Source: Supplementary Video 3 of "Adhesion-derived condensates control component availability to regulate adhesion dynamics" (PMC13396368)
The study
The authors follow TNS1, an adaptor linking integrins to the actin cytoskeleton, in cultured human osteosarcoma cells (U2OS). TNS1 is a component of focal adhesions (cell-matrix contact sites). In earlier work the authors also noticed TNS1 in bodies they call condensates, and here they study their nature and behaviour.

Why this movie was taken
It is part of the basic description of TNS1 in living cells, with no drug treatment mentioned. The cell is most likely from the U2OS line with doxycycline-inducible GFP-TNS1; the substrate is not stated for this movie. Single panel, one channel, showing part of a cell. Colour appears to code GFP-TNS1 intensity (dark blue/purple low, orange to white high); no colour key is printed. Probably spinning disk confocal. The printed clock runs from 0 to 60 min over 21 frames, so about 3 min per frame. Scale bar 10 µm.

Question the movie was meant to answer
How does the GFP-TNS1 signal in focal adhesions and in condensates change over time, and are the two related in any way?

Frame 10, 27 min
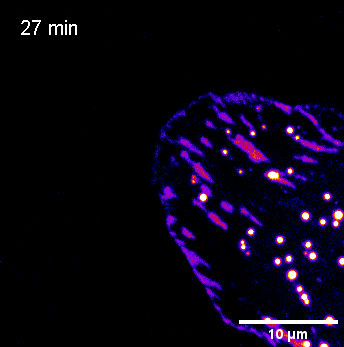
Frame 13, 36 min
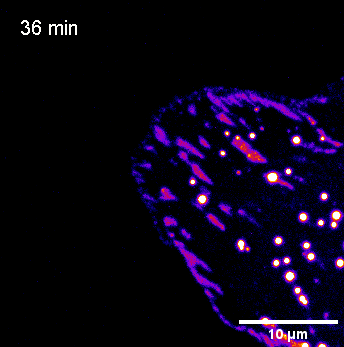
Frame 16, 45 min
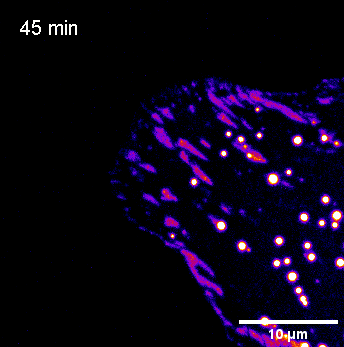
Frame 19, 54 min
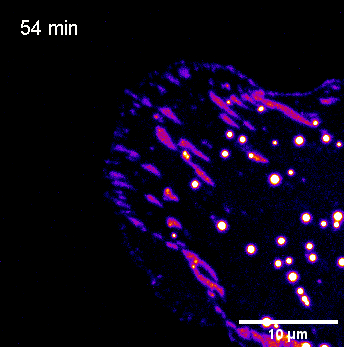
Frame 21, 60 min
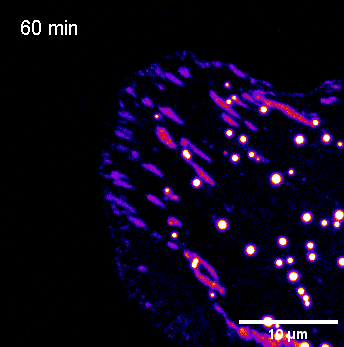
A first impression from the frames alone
A large condensate apparently relocates about 3 µm, and the adhesion it lands on collapses in the same interval. Through frame 15 the large condensate sits in the last haze of its own adhesion, and the inner adhesion is still elongated and mostly smooth. In frame 16 the old site is empty. A condensate of similar size sits at the inner end of the second adhesion, which is reduced to a short outer tail that keeps fading to frame 18. Elsewhere, collapse takes 6-9 min or longer. If the droplet moved (inference, as the transit is unseen), it may have come loose once its anchoring adhesion was used up, then drained or wetted the next one. A mature condensate would then help dismantle an adhesion, not only be its product. The alternative is coincident dissolution plus very fast local condensation.

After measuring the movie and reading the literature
A tensin droplet hops between two fading adhesions
In one event, a droplet of the adhesion protein tensin 1 appears to jump about 3 µm in under three minutes from one fading cell-attachment site to the next; that second site was already fading and much of it is hidden under the droplet, so there is no good evidence that the droplet destroyed it.

Not testable here: whether the droplet was followed in transit, whether it bound the second adhesion or only overlay it, and whether integrin or paxillin was lost. There is one channel, one plane and 3 min per frame, and this is one event in one cell.

The move. Between frames 15 and 16 a droplet vanishes and another of equal area (43 px) appears 3.3 µm further in. Estimated flux differs by 6.5%; width and profile match. The other 25 condensates in that step moved at most 2.5 px. Another matched loss and gain occurs at frames 20-21, but over only 0.9 µm. A new droplet of this size in 3 min would need about four times the fastest growth this droplet showed and more tensin than the whole receiving adhesion held. A few larger gains in a check look like mergers or fit contamination, two of them unverified. One body moving is the simplest reading.

Why it left is inference. By frame 15 its surrounding haze had nearly gone, and its old footprint was almost empty afterwards.

The receiving adhesion. Its visible outer tail was already down by a third before contact. It fell a further 44% in the contact interval, then more slowly. That contact step is steeper than in two untouched neighbours (24% and 23%) and near the 1st percentile of 241 intervals elsewhere, which speaks against a coincidence. But the haze strip by the old site fell 46% in the same interval, and by frame 18 both neighbours had lost more than the target. The inner half is under the saturated droplet. Extra signal along the axis may be surviving adhesion or droplet elongation. Collapse was therefore not seen, and contact as its cause is untested.

A faster movie. In Video 4, at 5 s per frame, one large droplet moves among three adhesions, once by 20 px in one frame. None of the 3 collapses: two keep 93-96%. The third, a thin strip that was stable before contact, keeps 82-85%, a point towards an effect, but that is the 10th percentile of 231 untouched dim adhesions. Mobility between adhesions is thus seen in 1 of 5 movies opened, in one droplet.

Context. The paper says adhesion-proximal condensates have very limited mobility and did not fuse with newly forming adhesions. No hop is mentioned in the text read; Supplementary Fig. 1, which shows this movie, was unavailable. Nearest known is p130Cas, whose droplets leave adhesions and sometimes return; tensin 3 droplets are released. What is left as new is one apparent transfer of a TNS1 droplet between adhesions, a modest qualifier to 'very limited mobility'.

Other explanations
1. Contact speeds loss of the second adhesion (about 10%; another 15% left undecided). For: tail x0.56 in the contact step, against 0.76 and 0.77 in two neighbours, and near the 1st percentile of 241 intervals; Video 4 strip stable at 93-97 before contact, then 0.82-0.85 of its value after. Against: decline began before contact; the haze strip fell to 0.54 in the same step; neighbours overtook the target by frame 18; loss slowed after contact; in Video 4 the other 2 of 3 touched adhesions kept 0.93-0.96, and 0.83 is the 10th percentile of 231 untouched dim adhesions.
2. Dissolution plus fast local condensation (about 6%). Against: this droplet's own fastest gain was about 5000 flux per frame; the 99th percentile gain of 405 is 5215; the whole receiving adhesion held 9253, while the new body has about 22800. For, and not fully excluded: a check lists four larger gains, up to +16431. Two coincide with a neighbour lost in the same step (frames 10-11, 12-13), so are probably mergers; the two at (335,224) lie beside another bright droplet and are probably fit contamination, which I did not verify.
3. One body leaves focus as another enters (about 4%). Against: equal size, width and flux, no blurred remnant. Video 4 does show defocused condensates.
4. Droplet lies over the adhesion without binding (about 35%, compatible with the best explanation). It stays there through frame 21.
5. Drift, splice or repeated frame: excluded.

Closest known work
Nearest, opened (passages): PMC12201949, p130Cas droplets emerge from focal adhesions, move into the cytoplasm 'and sometimes back to focal adhesions'; its Video 3 shows a droplet merging back into an adhesion. Same: release and return. Left as new: the protein (TNS1), and apparent transfer of one large droplet from a spent adhesion to a neighbouring one.
PMC12637021, opened (passages): GFP-TNS3 condensates form at adhesions, are released and fuse. No redocking in passages read.
PMC13396368 (source, opened): FA-proximal droplets nearly immobile; no transfer in the text read.
Lee, Yamada and Lo, PNAS 2023, tensin-1 phase transition during FA disassembly: seen only as a reference in a check, not opened, and may contain this.

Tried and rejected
Drift, repeated or spliced frames: rejected. Local regrowth: disfavoured, with the unverified large gains noted under rivals. 'Collapse is uniquely fast': not upheld, since the haze strip matches it and neighbours catch up, but the contact step is steeper than both neighbour adhesions and near the 1st percentile of 241 intervals. Material uptake by the droplet: flux rises about 1400 at the move and about 400-900 per interval after; clipped core, and similar gains occur elsewhere (median 397, 90th percentile 2018), so not resolvable. Corrected on review: the earlier draft said no other comparable loss/gain exists (there is a 0.9 µm one at frames 20-21) and that the Video 4 droplet arrives at frame 48 (it is already there at 46; the tracker followed another body in frames 41-47). Video 4 prints no scale bar: pixels only.

